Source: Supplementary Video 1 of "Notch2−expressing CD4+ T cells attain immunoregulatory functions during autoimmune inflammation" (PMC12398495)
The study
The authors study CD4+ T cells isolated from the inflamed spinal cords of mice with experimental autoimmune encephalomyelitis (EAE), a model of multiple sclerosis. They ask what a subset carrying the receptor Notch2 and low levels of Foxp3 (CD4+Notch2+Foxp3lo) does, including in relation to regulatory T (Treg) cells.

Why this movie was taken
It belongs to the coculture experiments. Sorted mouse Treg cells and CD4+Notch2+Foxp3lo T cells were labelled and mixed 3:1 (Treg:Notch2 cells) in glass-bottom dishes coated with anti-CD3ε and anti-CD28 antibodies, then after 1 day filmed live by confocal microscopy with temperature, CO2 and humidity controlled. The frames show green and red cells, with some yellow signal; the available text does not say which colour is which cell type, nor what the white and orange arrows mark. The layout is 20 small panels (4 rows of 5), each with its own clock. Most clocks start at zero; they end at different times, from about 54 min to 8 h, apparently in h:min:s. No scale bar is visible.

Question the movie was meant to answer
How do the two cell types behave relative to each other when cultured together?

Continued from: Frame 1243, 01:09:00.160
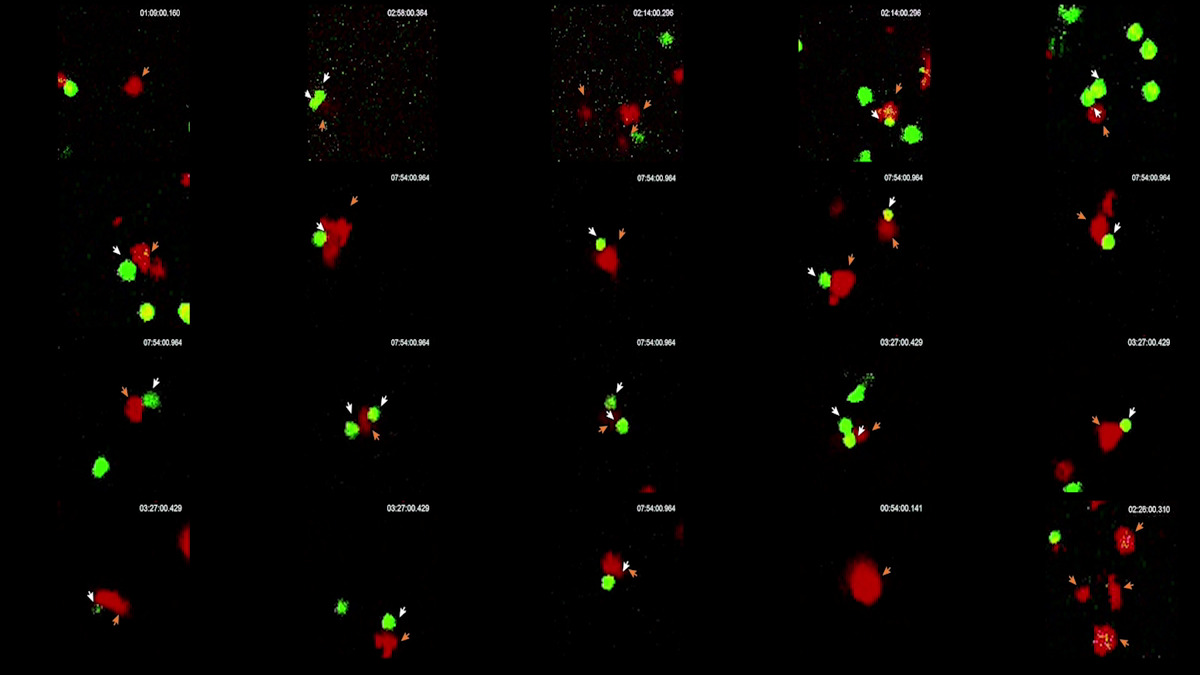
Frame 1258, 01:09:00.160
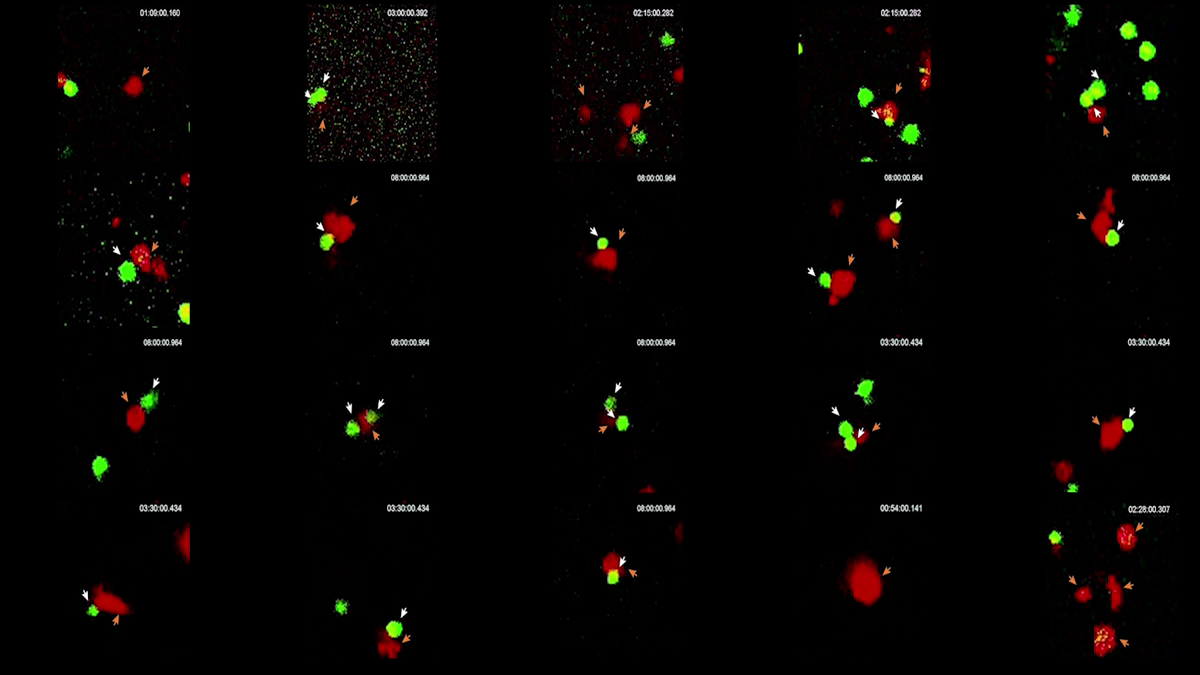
The small cells end the longest recordings still attached and mostly intact, and the last strong candidate for loss has recovered. The cell I suspected was damaged, a faint speck on its elongated partner at 3 h 27 min, is compact and bright at the partner's edge by 3 h 30 min. That fits a return into focus, though brief entry and release is not excluded.

Adhesion also tolerates partner remodelling. One large cell withdraws its lower lobe by 7 h 57 min while its small partner stays on and shows mixed label at the interface, probably actin-driven retraction around a stable contact. Another small cell moves closer and slightly overlaps its partner by 8 h. One of two flanking a shared partner turns dim and speckled at 8 h, too late to follow.

Overall, the movie shows long-lived, mobile, reversible contact between the populations. Membrane exchange remains possible, but I saw no clear completed engulfment or killing.

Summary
CD4+ T cells carry TCR and CD28, here engaged by the coated dish, so the two populations can meet without antigen-presenting cells. Small, mostly round cells formed long-lived contacts with larger, irregular cells. Many were already paired at the first frame, after a day together. Others were recruited during filming: one lone small cell crept toward a large cell and touched it at about 40 min, and an irregular one only brushed its partner for half an hour before committing at 38 to 42 min. In all eight panels that run to 8 h, at least one pair stayed in contact at 95% or more of the time points, while the large cells extended and retracted processes. Small cells slid around their partners, and sometimes the large cell swung around the small one. This suggests mobile adhesion, probably integrin-based and actin-dependent.

Contacts also ended. Small cells released at about 42 min, 1 h 05 min, 2 h 05 min, 2 h 11 min and 2 h 42 min in different panels. Small cells often dimmed or became mixed-label over a partner, then returned compact. A strong candidate for loss, reduced to specks by 54 min, was compact and outside by 1 h 57 min.

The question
The movie answers this partly. The two populations find each other, adhere for minutes to hours, reposition without separating, and sometimes let go or change partners. The authors' caption says the two populations interact directly, and the contacts support that. I saw no clear completed killing or engulfment; brief entry and release, or membrane exchange, remains possible.

The movie does not show which population is Treg, who initiates contact, whether Notch2 is involved, or whether function changes. Selected panels without contact controls, one of which replays its footage, cannot give frequency or preference.

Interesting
First, small cells repeatedly disappear into a partner's outline and emerge intact, often within one or two 3-min time points. They probably crawl over or under it, but transient entry (cell-in-cell behaviour) is possible. I am moderately confident in crawling. Fast z-stacks with membrane dyes and a pH-sensitive probe would separate these.

Second, mixed label concentrates at some contacts but is a poor sign of transfer. One cell carried it before ever touching its filmed partner, peaked during overlap and fell on release at about 1 h 05 min; another gained a broad mixed interface at 40 min and lost nearly all of it by 2 h 50 min while still beside its partner. Optical overlap fits both changes. Trogocytosis is still plausible elsewhere, since T cells from the EAE-inflamed nervous system, and Foxp3+ cells in particular, acquire membrane readily (PMC3852262). Single-dye controls, dye swaps, and flow cytometry of separated cells for partner-specific surface proteins would test it.

Third, small cells stay attached for hours while sliding, resembling mobile "kinapses"; on cell-sized stimulatory spots, human naive CD8 T cells keep these for more than 3 h, so durable contact needs no stable synapse (PMC5775504). Such contacts could sustain Notch signalling or suppression. I am fairly sure of the mobility, not of its function. LFA-1 blockade, Notch2 deletion or ligand blockade, and a Notch reporter would test mechanism; tracking against same-type pairs would show whether contact is selective.

